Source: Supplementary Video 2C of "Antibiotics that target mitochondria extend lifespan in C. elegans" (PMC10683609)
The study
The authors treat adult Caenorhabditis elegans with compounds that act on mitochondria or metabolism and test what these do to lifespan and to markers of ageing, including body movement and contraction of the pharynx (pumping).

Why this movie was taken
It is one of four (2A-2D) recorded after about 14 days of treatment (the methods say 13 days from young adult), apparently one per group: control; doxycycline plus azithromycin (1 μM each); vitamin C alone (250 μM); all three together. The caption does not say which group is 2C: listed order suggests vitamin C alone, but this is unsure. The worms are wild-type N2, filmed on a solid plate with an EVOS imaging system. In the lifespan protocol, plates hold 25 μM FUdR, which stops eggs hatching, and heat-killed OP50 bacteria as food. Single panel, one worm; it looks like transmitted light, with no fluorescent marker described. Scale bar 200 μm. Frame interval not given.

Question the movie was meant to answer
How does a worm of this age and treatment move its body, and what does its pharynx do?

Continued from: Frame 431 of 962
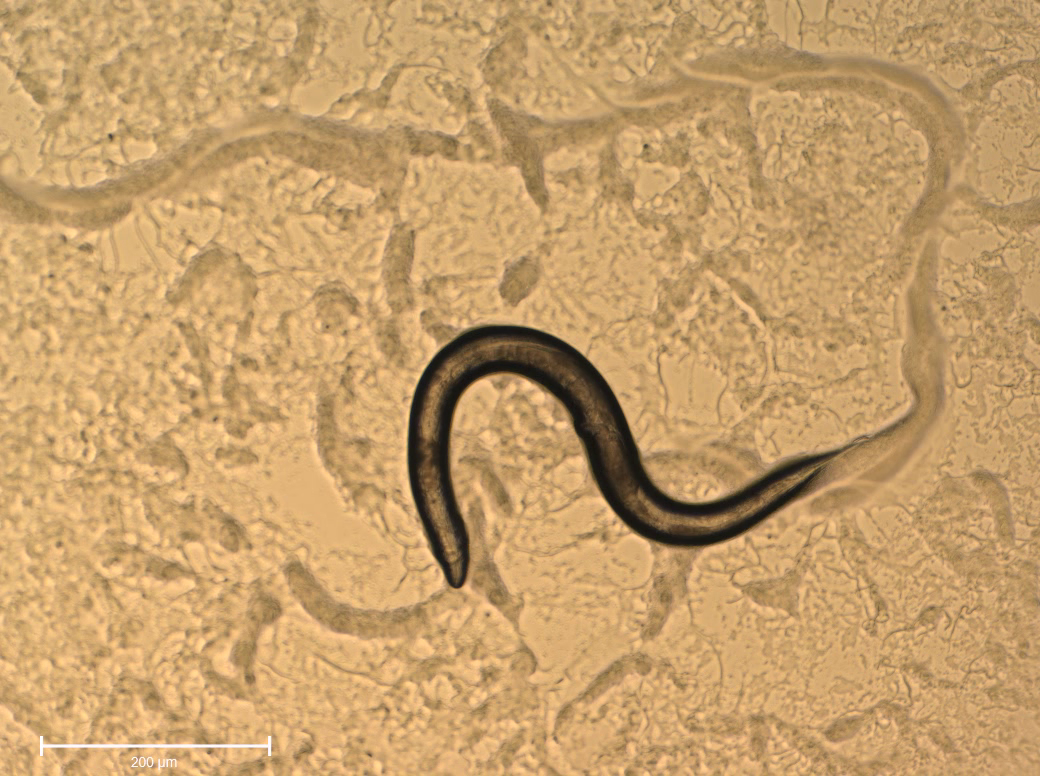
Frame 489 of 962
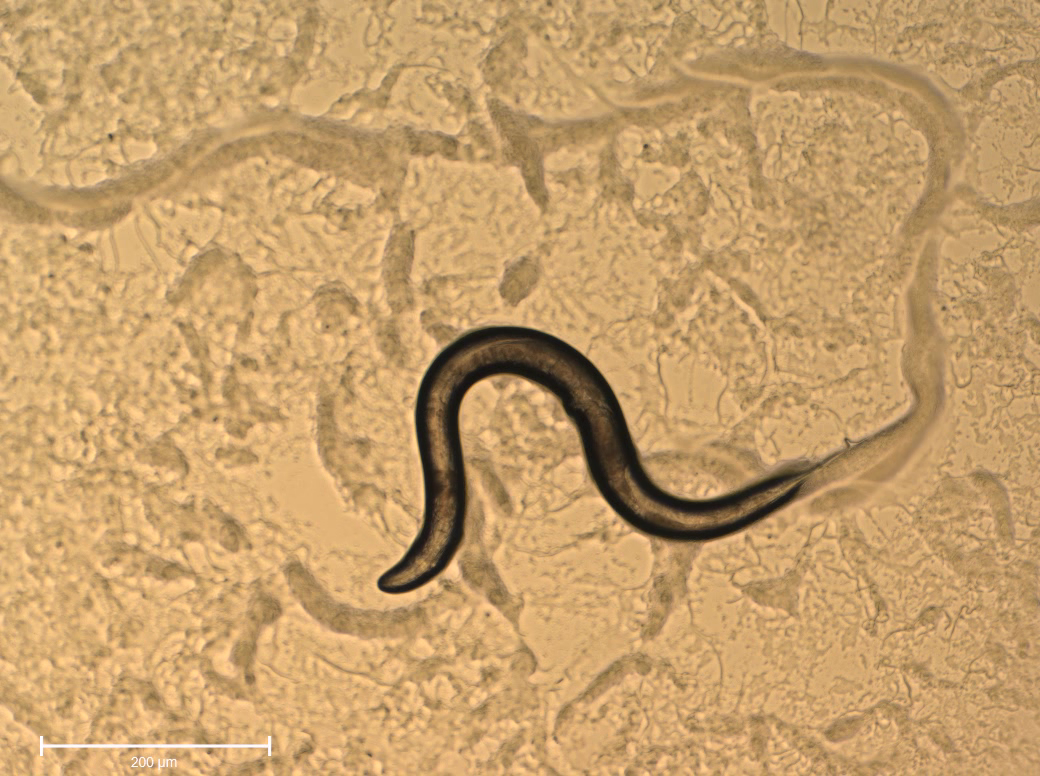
The worm makes another short forward advance while bending its head dorsally, and this time the bend spreads into the neck. The head moves away from the vulva side, partly straightens midway, then swings dorsally again and furthest at the end. Dorsal muscle is probably shortening at the head and then behind it as ventral muscle there relaxes, so the front of the old ventral hook now reverses curvature at the neck.

The probable vulva advances headward by roughly 20 µm, with little progress around the midway pause, and the tail is drawn along its furrow. The trunk bends stay nearly fixed on the agar, consistent with modest continued forward drive. The border between the dorsal head bend and the ventral bend behind it moves from about 55 to 140 µm behind the nose, much further than the body slides, so dorsal contraction is being passed back along the neck. This fits a new forward wave better than the earlier head-only swings did, but it has not yet reached the trunk. The interrupted swing could reflect exploratory head activity superimposed on the wave, or uneven drive with age. The grinder continues its quick backward jerks, so pumping runs on alongside.

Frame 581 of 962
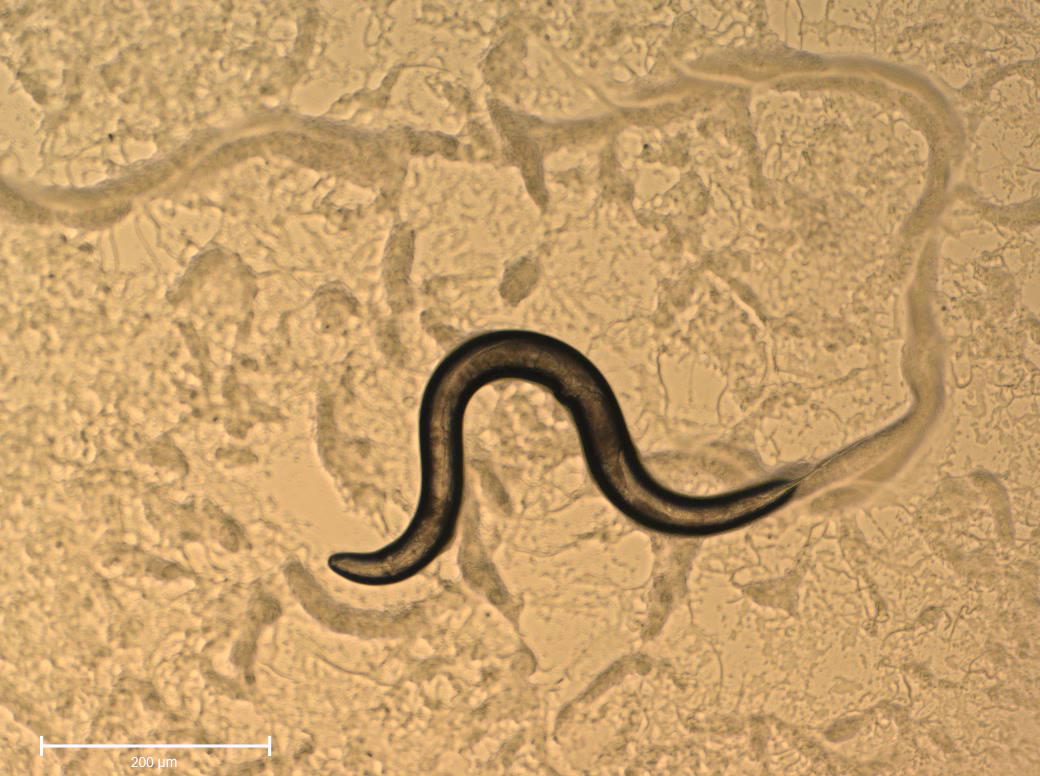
The worm first eases its dorsal head bend, then rebuilds it more deeply and creeps forward again. The head swings back until head and neck are almost straight, then turns away from the vulva side in steps, pausing partway before a strong final curl. Dorsal muscle in the head probably relaxes, then shortens again as ventral muscle there releases.

The trunk gains little: about 3 µm while the head straightens, then about 8 µm in two small steps as the dorsal curl is rebuilt. The tail follows slightly and the ventral arch stays almost fixed on the agar, so the vulval region is being drawn into it. The new wave was interrupted but not lost: a shallow dorsal curve persists in the neck while the head straightens, and the border with the ventral bend ends further back, about 170 µm behind the nose. In other work, head oscillations can run without trunk propulsion, and here they seem to ride on this slow wave; forward drive is probably intermittent, though age-related weakness remains possible. The grinder's jerks continue at an unchanged pace while the trunk is nearly still.

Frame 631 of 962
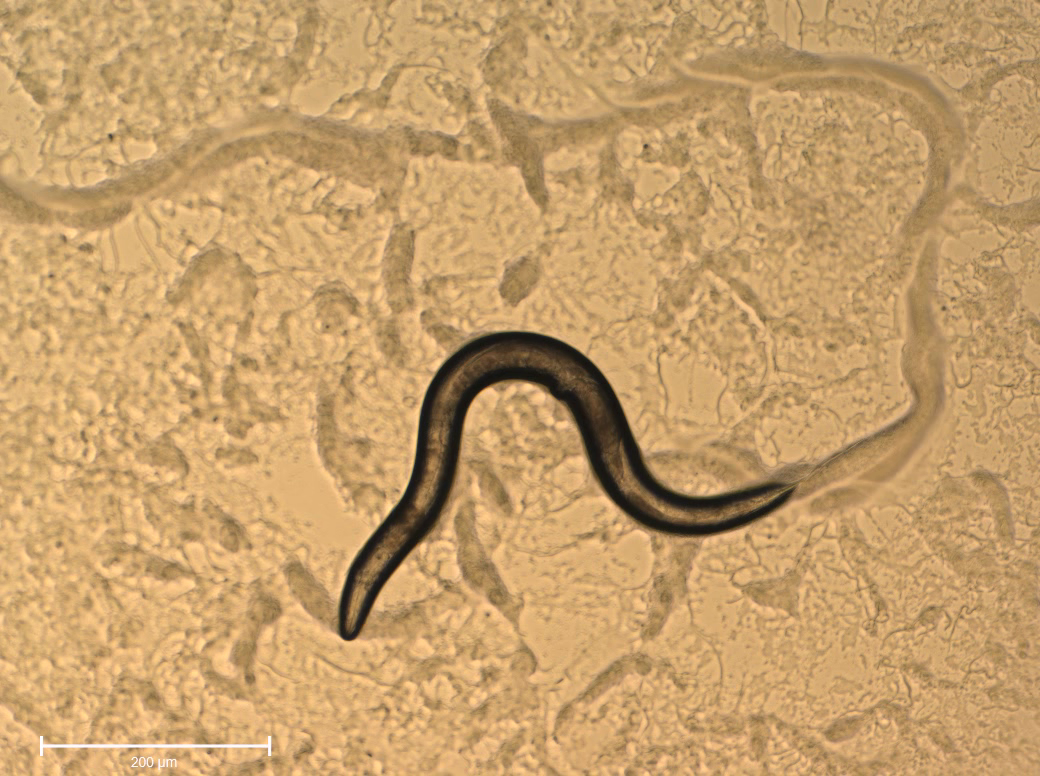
The worm swings its head back from dorsal to ventral while the dorsal bend behind it moves on down the neck. The dorsal curl straightens first at the head. The head tip then hooks toward the vulva side, and at the end it nearly stops while the head straightens and the region behind it swings ventrally. Ventral muscle is therefore probably shortening from the tip backward as dorsal muscle relaxes.

The probable vulva, tail and ventral arch hardly shift, the trunk gaining only about 6 µm. Yet the peak of the dorsal bend travels from about 75 to 155 µm behind the nose, far more than this slide could account for, so contraction is truly being relayed tailward from the head to the front of the trunk. The bend weakens by roughly 40% on the way. Head bending and the start of the forward wave are therefore working, while the relay fades before it gives thrust. A pause in forward drive and poorer coupling with age both fit. The grinder still jerks backward every five or six frames, so pumping is unaffected by the trunk's pause.

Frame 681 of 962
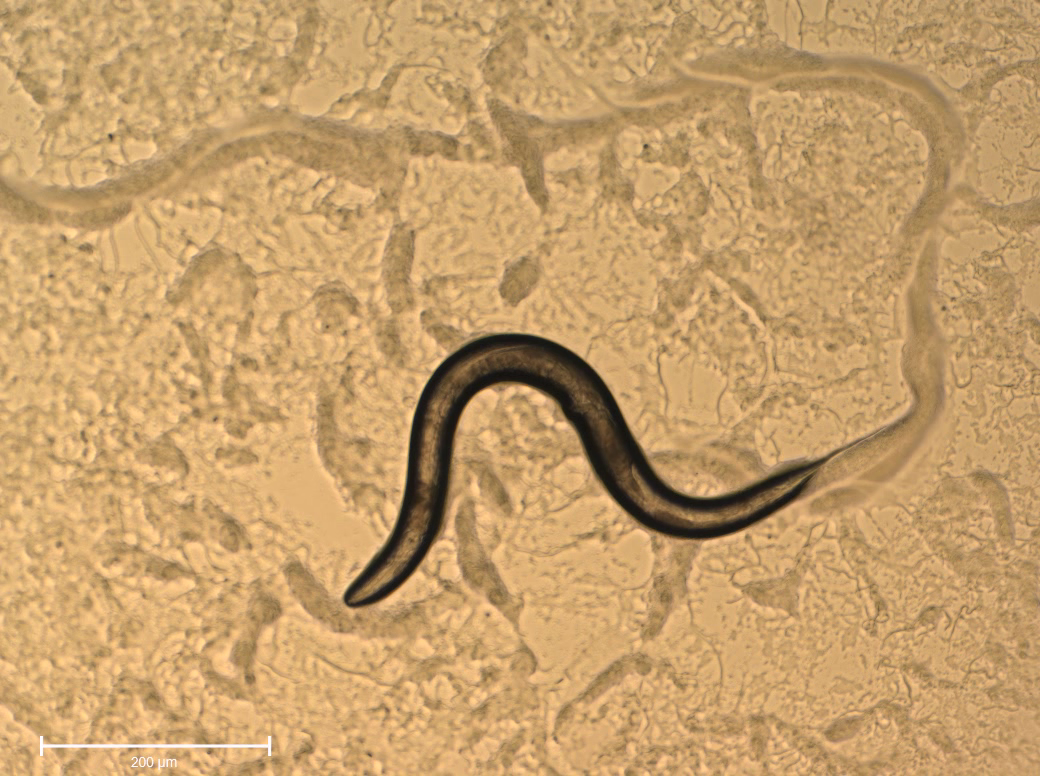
The worm holds its trunk still while its head makes small dorsal and ventral swings, then reverses abruptly for a second time. The head tip straightens toward the dorsal side, returns briefly, swings dorsally again and holds, so head muscle works before the trunk is engaged. Only in roughly the last quarter does the probable vulva retreat, by about 28 µm, as the tail slides back into its furrow and the head withdraws with it. The first few frames of this backing are the fastest trunk movement so far. The ventral arch stays nearly fixed on the agar, so it again passes headward along the body.

The dorsal bend, which had been passing tailward down the neck, is now carried headward again along the body as the worm backs through it, and merges with the dorsal bend of the head. The reversal therefore cuts off the weak forward wave before it reaches the trunk. The prompt backing of vulva, tail and head together argues against a failed link between head and trunk; a switch toward AVA/A-type drive is probable, its trigger unknown. The grinder goes on jerking before and after the switch, so the pharynx keeps pumping.

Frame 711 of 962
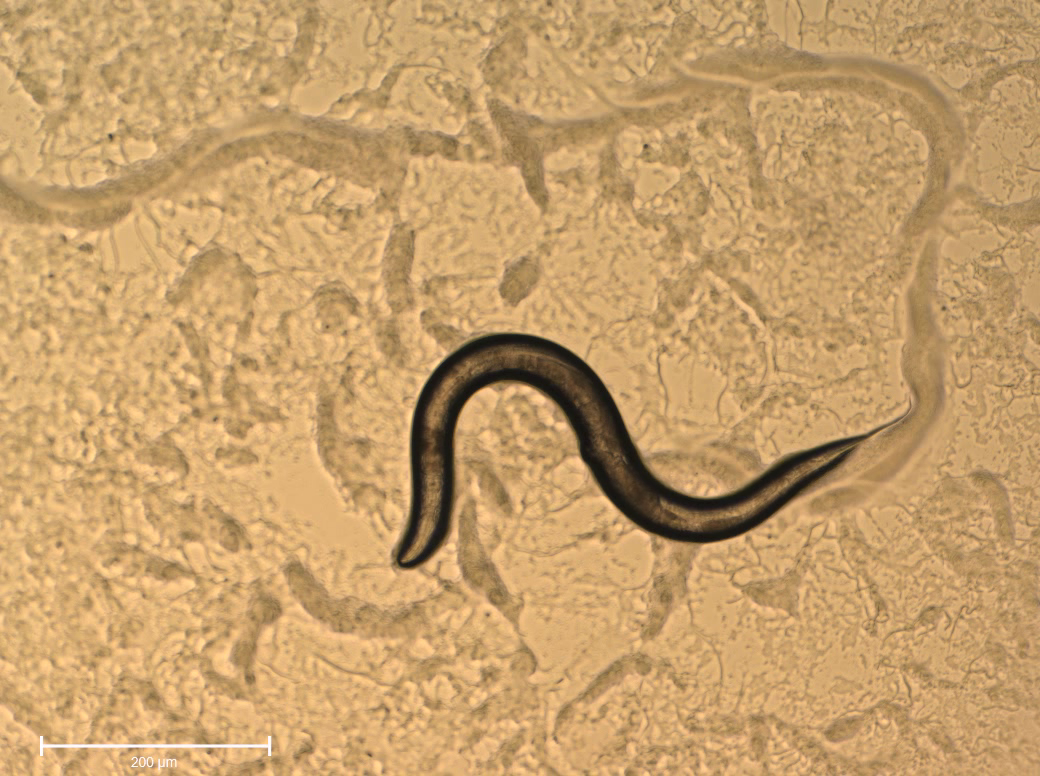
The worm sustains its second reversal, backing up as one unit. The probable vulva retreats tailward by roughly 40 µm, mostly in the first half, then more slowly, while the tail slides a similar distance along its furrow. The ventral arch and the dorsal bend behind it stay nearly fixed on the agar, so both pass headward along the body, with trunk muscle still relaying backward waves.

The head moves somewhat further. It mostly withdraws along the neck's former path but also swings ventrally, fastest midway, flattening the neck's dorsal bend; dorsal tension there probably eases. At the end only the tip curls dorsally again, which suggests independent head activity during backing. The rear trunk regains a shallow ventral bend, as in the first reversal. Its return as the rear enters the same furrow favours guidance by the furrow over a tail-seeded wave, though neither is excluded.

The outline of the terminal bulb shows faintly around the dark grinder spot, which keeps jerking backward and returning. Pumping therefore continues during this reversal too, as it did in the first.

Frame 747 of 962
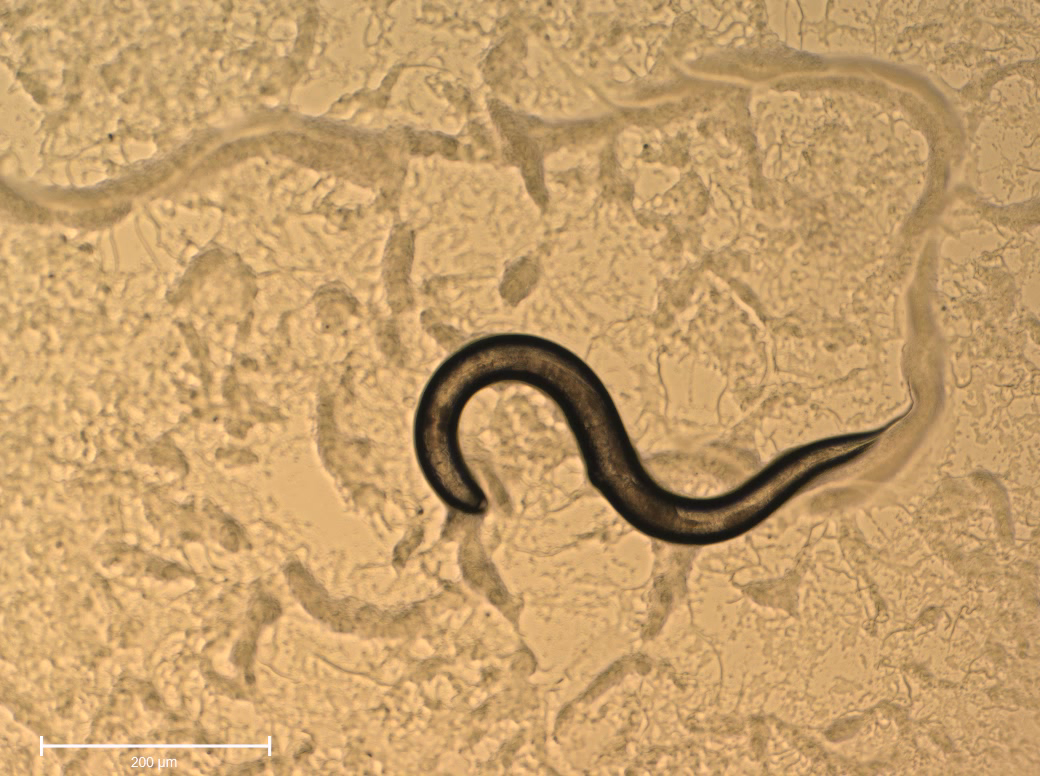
The worm is finishing its second reversal and bending its head and neck deeply toward the ventral side. The probable vulva retreats tailward by about 20 µm, mostly in the first half, then nearly stops as the tail's slide slows too. The head uncurls from its dorsal bend as the body backs up, then keeps hooking ventrally after the trunk has stalled. Withdrawal alone therefore cannot explain the hook: ventral head and neck muscle is probably shortening as dorsal muscle relaxes.

In other work, reversals often end in a deep ventral bend driven by neurons such as SMDV and RIV, which can begin an omega turn. That is possible here, but the head is still well clear of the trunk and similar hooks earlier opened again. The rear ventral bend deepens slightly and the tail tip hooks dorsally again against the furrow, further supporting guidance by its wall. The grinder can still be seen to jerk early on; later the bending head hides some of its movement, so its rhythm cannot be followed to the end.

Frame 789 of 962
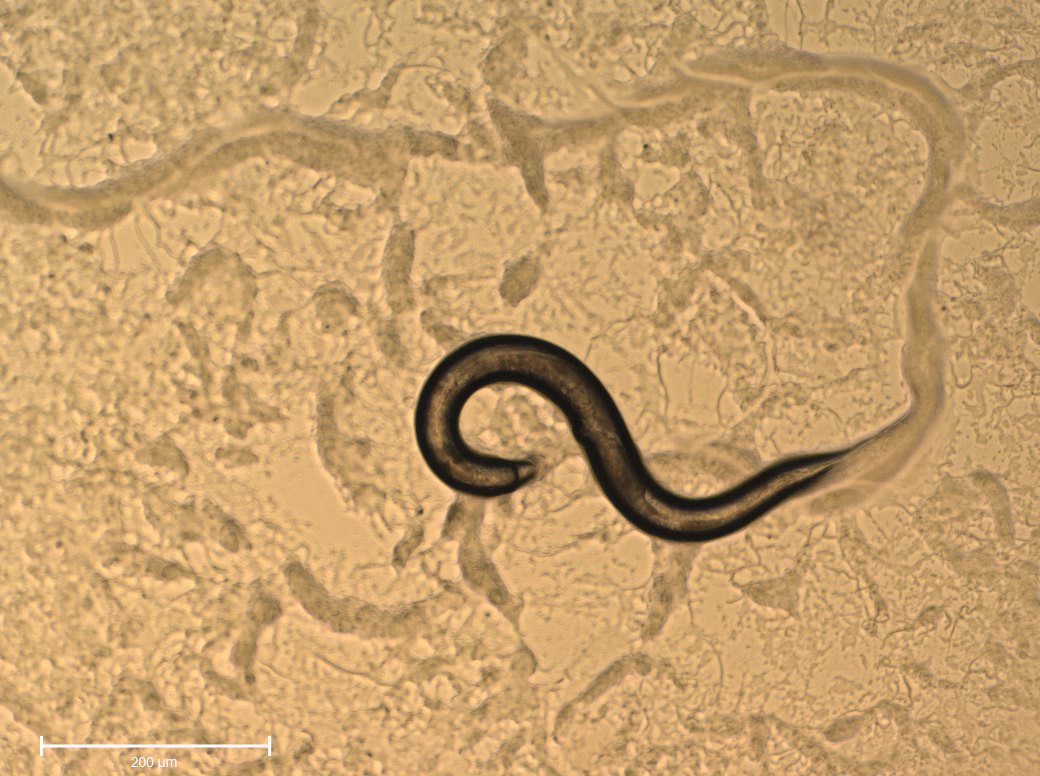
The worm switches from its second reversal back to forward crawling, with the head leading and the trunk following. In the first half the head and neck curl further toward the vulva side while the probable vulva moves only about 8 µm, so ventral muscle there is probably shortening ahead of any strong thrust. The vulva then advances headward by a further 25–30 µm, and the tail draws along its furrow. Both large bends stay nearly fixed on the agar, so trunk muscle is again relaying them tailward.

As thrust builds, the tip uncurls and reaches forward, probably as ventral tension eases there, and ends within about 50 µm of the trunk without contact. A reversal, deep ventral bend and forward run match the sequence of an omega-like turn in other work, making one more plausible than before, but incomplete: a similar approach earlier ended in reversal. The strong restart suggests that trunk muscle can still respond well after a pause, favouring intermittent drive over steady weakness. A few grinder jerks can be made out, but the head is tilted and the pumping rhythm cannot be followed here.

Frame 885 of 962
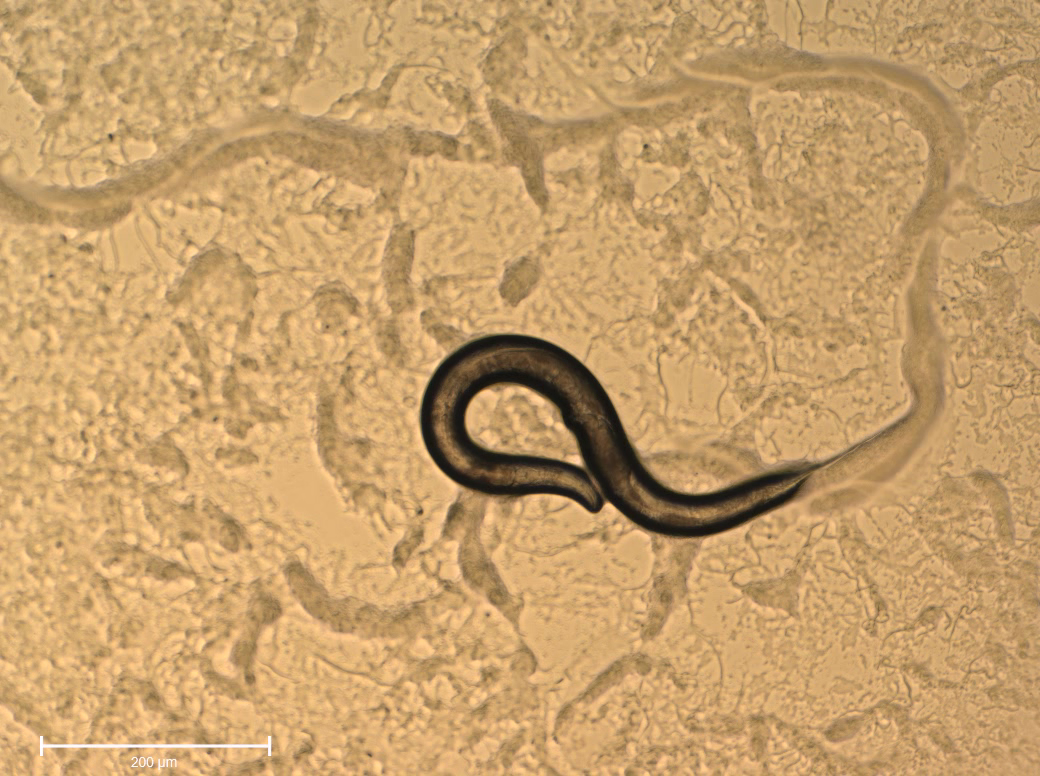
The worm closes the loop: its head reaches its own trunk for the first time, just behind the probable vulva. Forward thrust is mainly early, when the trunk advances by about 18 µm; the trunk then nearly stops while the head keeps moving. Head muscle first reaches forward, curls dorsally, then straightens ventrally until the tip meets the trunk. The tip briefly passes out of sight at the trunk's edge, probably tucked under or over it, then bends dorsally again and lies along the ventral flank, pointing tailward. Around first contact the trunk slips back by about 4 µm, perhaps recoil from the pressing head, and regains this at the end.

Closure makes the omega-like turn more likely, but the head has not yet slid along the body to a new heading. In other work, nose touch through neurons such as ASH, FLP and OLQ can trigger withdrawal or reversal; the final dorsal bend could be such avoidance, passive deflection or normal head bending. The slip is too small to call a reversal.

The crosswise line vanishes as the blurred tip comes into focus, supporting a tilted, probably lifted head. While the head is tilted or against the trunk, the grinder cannot be followed, so pumping is not readable in this interval.

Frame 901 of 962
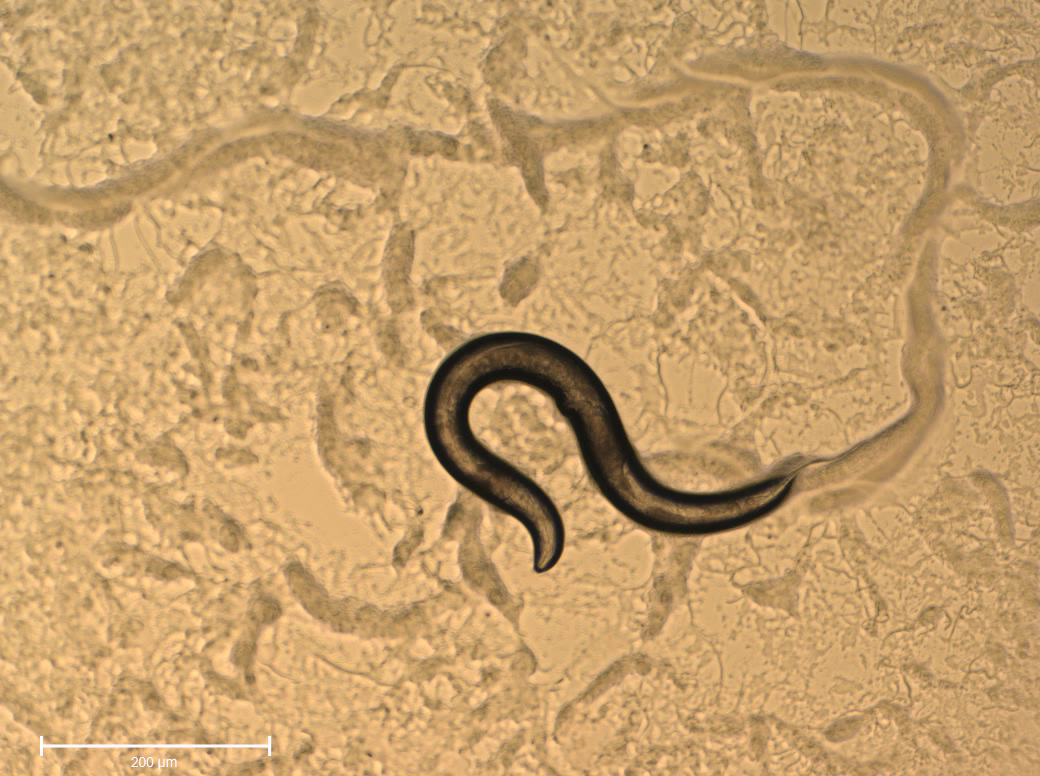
The worm breaks contact with its own trunk by steering dorsally and starting forward again, not by reversing. The head swings about 70 µm away from the trunk, starting slowly, moving fastest past midway and easing at the end. The dorsal curl strengthens behind the tip and the neck swings out with it. Dorsal head and neck muscle is probably shortening while ventral tension there eases. Because bending continues after contact is lost, passive deflection cannot explain most of it; touch avoidance and ordinary head oscillation both remain possible.

The trunk joins in late: the probable vulva advances headward by about 13 µm, most of it in the second half and still speeding up, and the tail is drawn in, while the ventral arch stays nearly fixed. Head bending and thrust therefore rise together, which favours a forward wave on a new heading, although earlier dorsal bends stalled or were cut off. The closed omega turn I favoured now looks less likely, as the loop has reopened.

Once the head is clear of the trunk, the grinder comes back into view.

